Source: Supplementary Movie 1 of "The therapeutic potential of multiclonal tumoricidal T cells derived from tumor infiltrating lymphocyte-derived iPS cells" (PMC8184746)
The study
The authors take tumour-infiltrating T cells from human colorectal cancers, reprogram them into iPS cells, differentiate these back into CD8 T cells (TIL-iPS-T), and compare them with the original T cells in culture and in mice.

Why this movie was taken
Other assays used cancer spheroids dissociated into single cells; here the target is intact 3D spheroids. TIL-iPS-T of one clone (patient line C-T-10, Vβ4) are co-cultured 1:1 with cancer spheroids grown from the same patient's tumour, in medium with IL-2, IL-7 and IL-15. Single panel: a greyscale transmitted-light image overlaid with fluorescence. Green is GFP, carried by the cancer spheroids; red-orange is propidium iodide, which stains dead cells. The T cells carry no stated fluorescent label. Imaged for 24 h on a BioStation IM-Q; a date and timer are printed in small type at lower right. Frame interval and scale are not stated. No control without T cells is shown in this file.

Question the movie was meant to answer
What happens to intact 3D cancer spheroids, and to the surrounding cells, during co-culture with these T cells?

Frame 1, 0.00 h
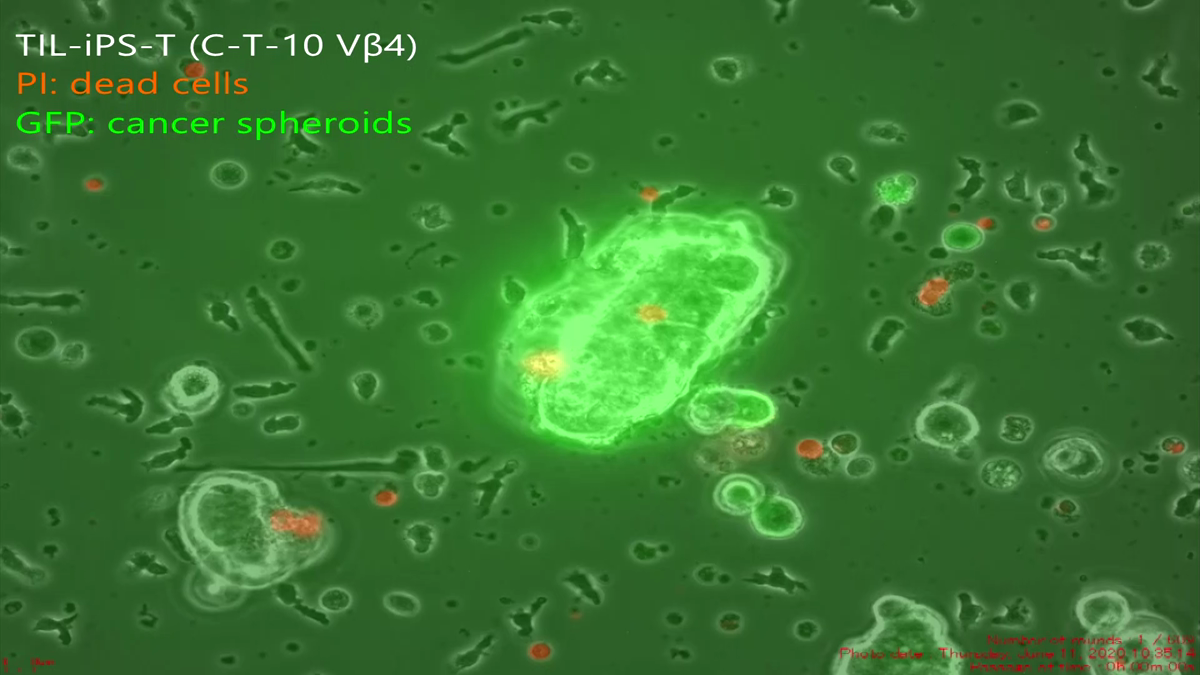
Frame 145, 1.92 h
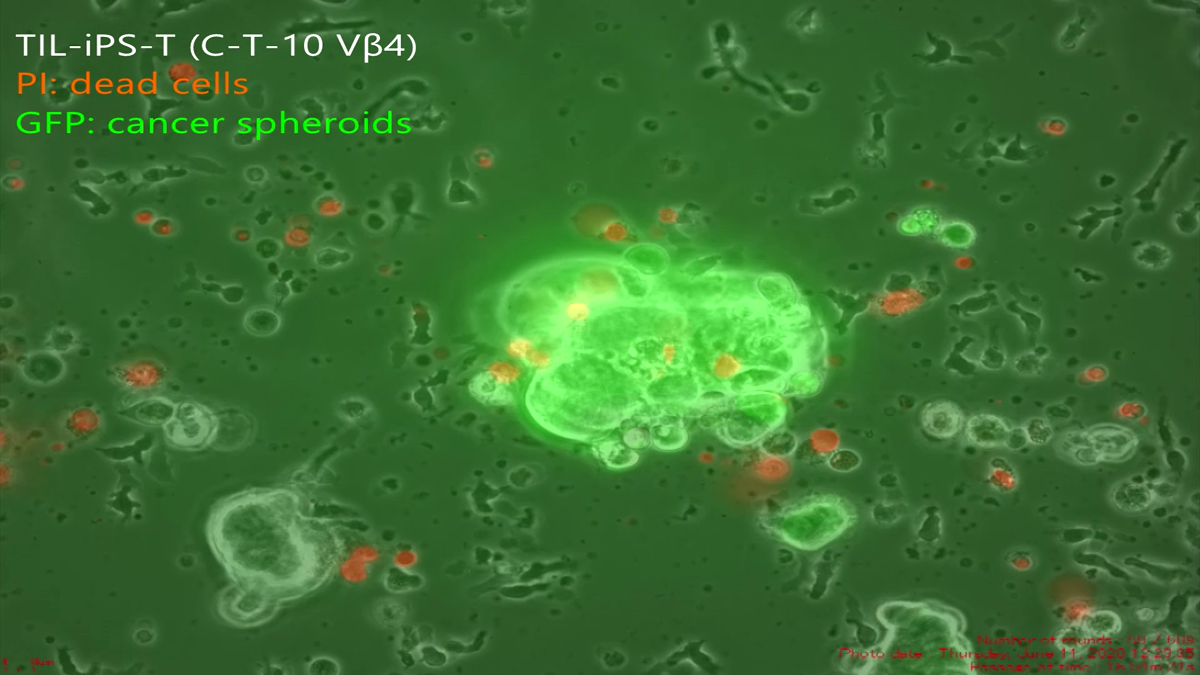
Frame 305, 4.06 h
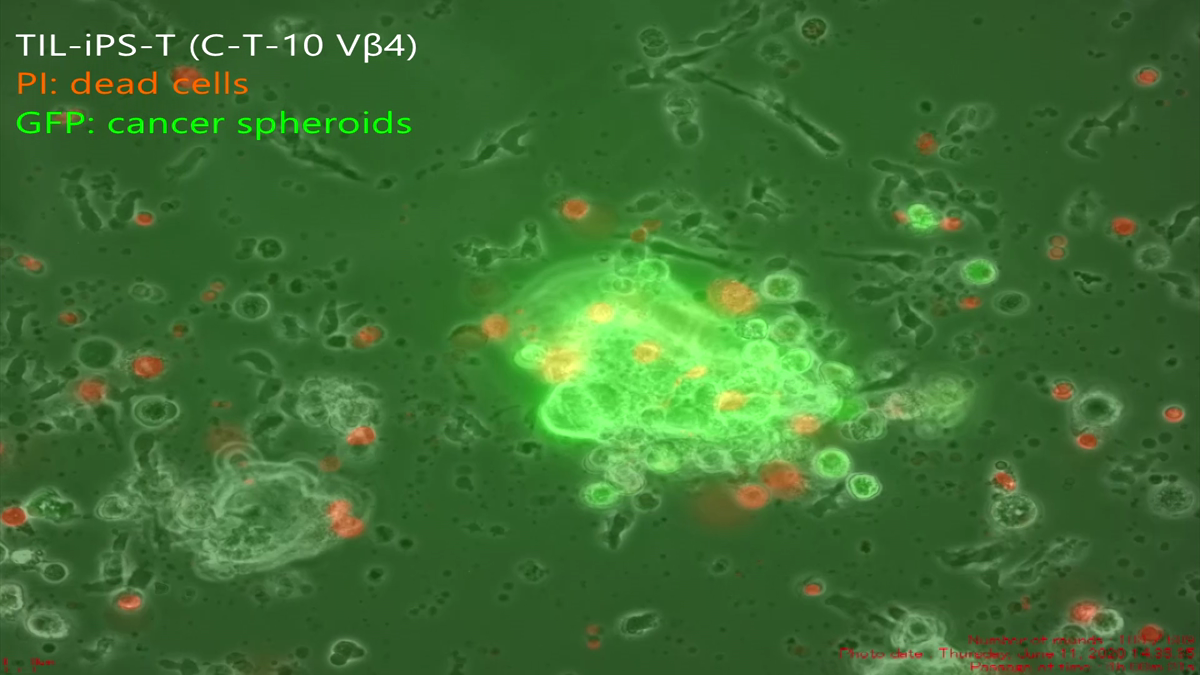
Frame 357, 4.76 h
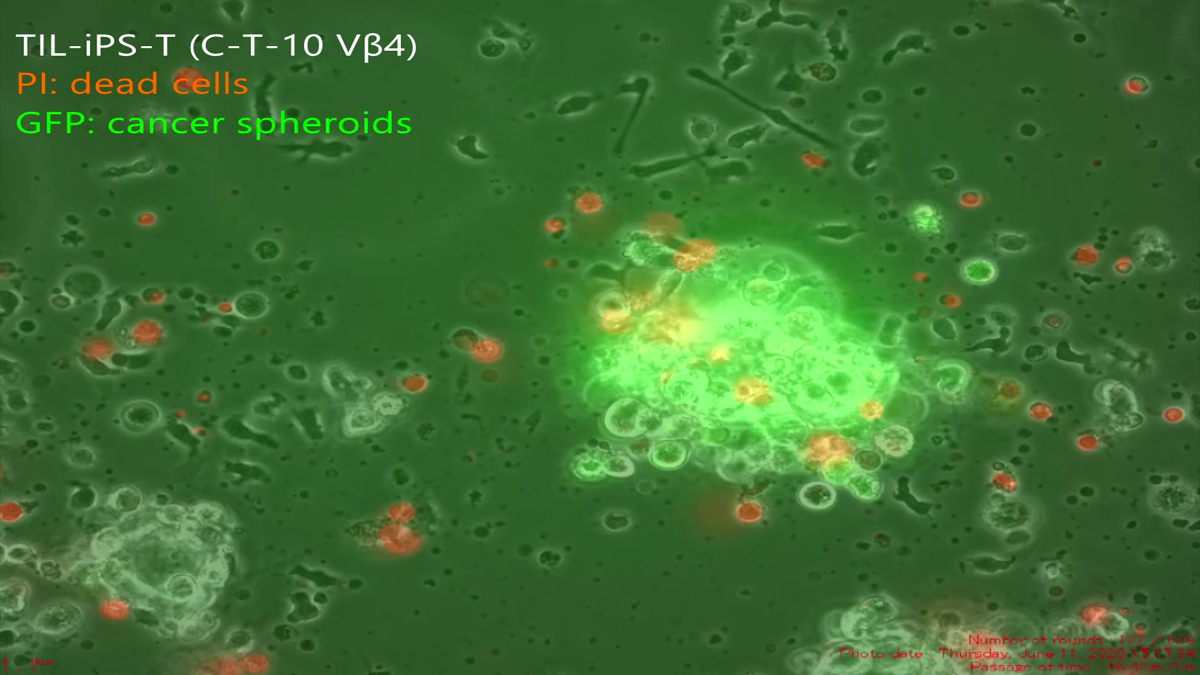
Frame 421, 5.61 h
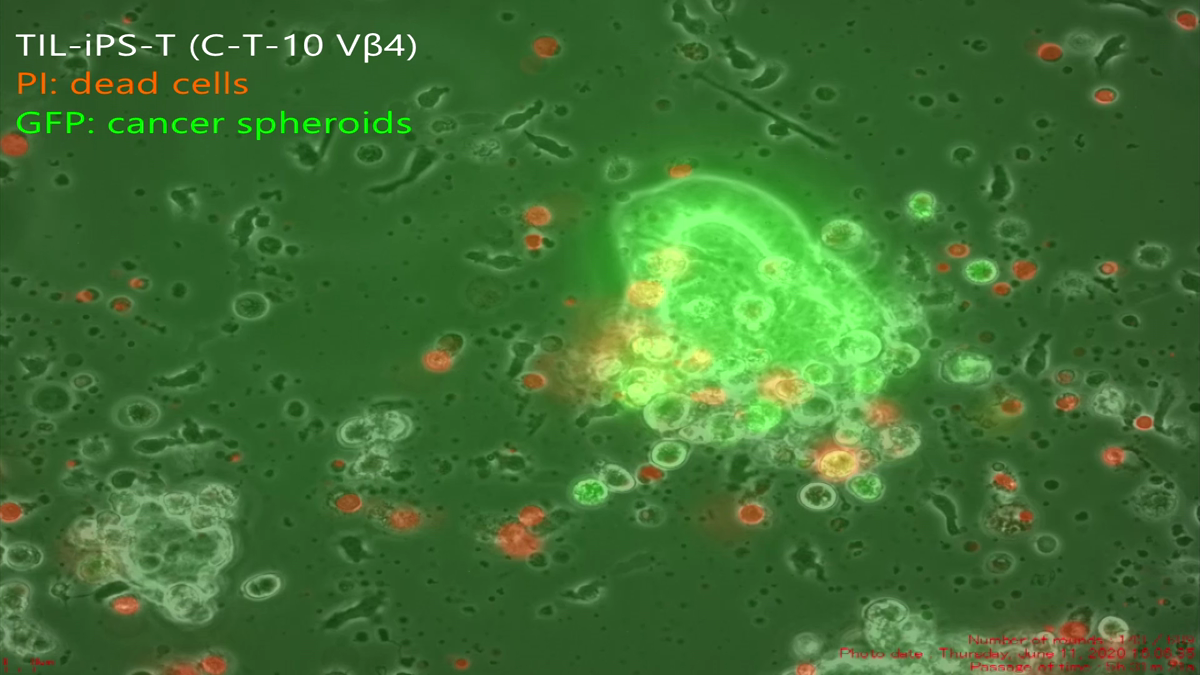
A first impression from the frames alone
Separate aggregates lose cohesion within about the same two hours. The small GFP-positive clump splits by about 2.7 h, the large spheroid frays between 2.7 and 4.1 h, the GFP-poor cluster loses its border from about 3.7 h, and the lower-right cluster looks ragged by 4.8 h. Several of them begin with a smooth outline. Independent T-cell contacts might be expected to give more scattered times. Near-synchrony would fit a shared soluble cue such as IFN-gamma or TNF, a protease, or the medium itself, but this is inference from only four aggregates.

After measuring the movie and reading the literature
Tumour clumps fall apart at scattered times
In one movie of tumour clumps with matching killer T cells, nine clumps were loose or loosening at times spread from about half an hour to four hours, and the largest frayed on one side about ten hours before the other, so a single signal setting one shared time is poorly supported.

First, what could not be tested. The paper has one movie, with no T-cell-free or transwell control, so no cause is shown. Timing was scored once, by eye, unblinded.

The claim is that separate tumour aggregates loosen within about the same two hours, hinting at a shared soluble signal. The loosening is real in 4 of 4 named aggregates: small green clump 2.1-2.3 h, GFP-poor cluster 3.8-4.2 h, lower-right cluster 3.85-4.0 h, large spheroid's lower-right rim 1.4-2.4 h. Their midpoints span about 2.1 h, so the reader's number holds for those four. An automatic change-point agreed in two of four objects tried. There is no repeated frame or stage or focus jump.

But the four were a selection. Four other small clumps open at 0.5-1.5 h, and a mass entering from the left is already loose by 2.3-2.6 h. Of nine objects, 4 fall in the 2.0-4.1 h window. This count has a weakness: those four are perhaps two or three cells each, and one may be a doublet or a dividing cell. Without them, 3 of 5 lie in the window. So the count weakens synchrony without excluding it among larger aggregates.

The large spheroid adds a second argument. Its lower right frays by 2.4 h, while its upper-left rim stays smooth to about 13 h. Dead-cell dye reaches 20% of the lower-right rim at 7.2 h, with a dip at 8.0 h, and passes 20% of the upper left only at 14.4 h. Against this, before 5 h the upper left carries slightly more dye, and the spheroid turns. One medium bathes both sides, so a uniform cue alone fits poorly.

Local contact fits better but is thinly supported. In 1 of 9, a lymphocyte-sized cell docks and the clump blebs 10-15 minutes later. In 5 more, motile cells touch or lie beside the clump without a timed docking. One opens with no T cell clearly docked; two could not be scored. The GFP-poor cluster tolerated contact for nearly two hours. I put contact at about 60%.

Medium change remains open: spheroids leave Matrigel culture for serum medium, and colorectal spheroids can separate on gentle handling. A soluble cue is not excluded; two larger clusters opening within 15 minutes is its best support.

The paper says only that the spheroids 'collapsed'; Fig. 5 shows none intact. Contact-linked organoid killing is published, as is slower cytokine killing of distant clusters. Low interest.

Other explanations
1. Medium or handling change, about 22% as main driver. For: spheroids grown in Matrigel with EGF and bFGF go into D-MEM with 10% serum and cytokines, no Matrigel stated; colorectal spheroids elsewhere give single cells on gentle harvesting; no control. Against: one-sided fraying over about 10 h (1 of 1 large spheroid); blebbing after docking (1 case).

2. Shared soluble cue (IFN-gamma, TNF, protease), about 10% as main driver. For: C and D open within about 15 min of each other; the reader's four span about 2.1 h; IFN-gamma and TNF measured, but at 48 h; cytokine killing of distant clusters is published, with conditioned medium over days. Against: opening at 0.5 h, 4 of 9 in the window, one-sidedness. Different thresholds could still give scatter, so not excluded.

3. Selection or chance explains the look of synchrony (not a cause of loosening). For: five omitted objects, four clearly earlier. Against: those four are very small; among larger ones 3 of 5 are in the window. No null model.

4. Focus, stage or splice artefact, under 3%.

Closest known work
Nearest: PMC9849137 (BEHAV3D; passages read). Same: live killing of intact patient organoids by engineered T cells; death of single organoids tracks cumulative, prolonged T-cell contact; sensitivity differs between organoids. Differs: dead-dye readout, thousands of tracks; loss of cohesion not the measure in passages read. Left as new here: only loosening times for nine objects in one uncontrolled movie, with no new principle.

PMC8771540 (passages read): T cells with CEA-CD3 engagers on colon organoids, caspase-3 time-lapse, weak bystander killing.

PMC11967296 (passages read): distant antigen-negative breast tumoroids killed through IFN-gamma and TNF-alpha without T-cell accumulation; the published form of the soluble-cue idea, slower.

PMC5951939 (passages read): Vδ2 T cells destroy colorectal spheroids; gentle harvest also yields single cells.

PMC13476892 (passages read): iPSC-derived γδ T cells on colorectal organoids; no cohesion timing in passages read.

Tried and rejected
Fixed-region texture: confounded by drift and passing cells; only F's arrival and the L rim were readable. Tracked change-points: usable in 2 of 4 (B, C); D (1.84 h, timer text) and J (1.32 h) disagreed with the eye and were rejected. L rim texture by sector: too noisy. L PI by sector: early values go against the one-sided reading and late ones are unusable after about 18 h. Scale bar unreadable, so no micrometre sizes. D's corner cell as a docked T cell: rejected after a check. Automatic contact tracking was not attempted, as T cells are unlabelled.

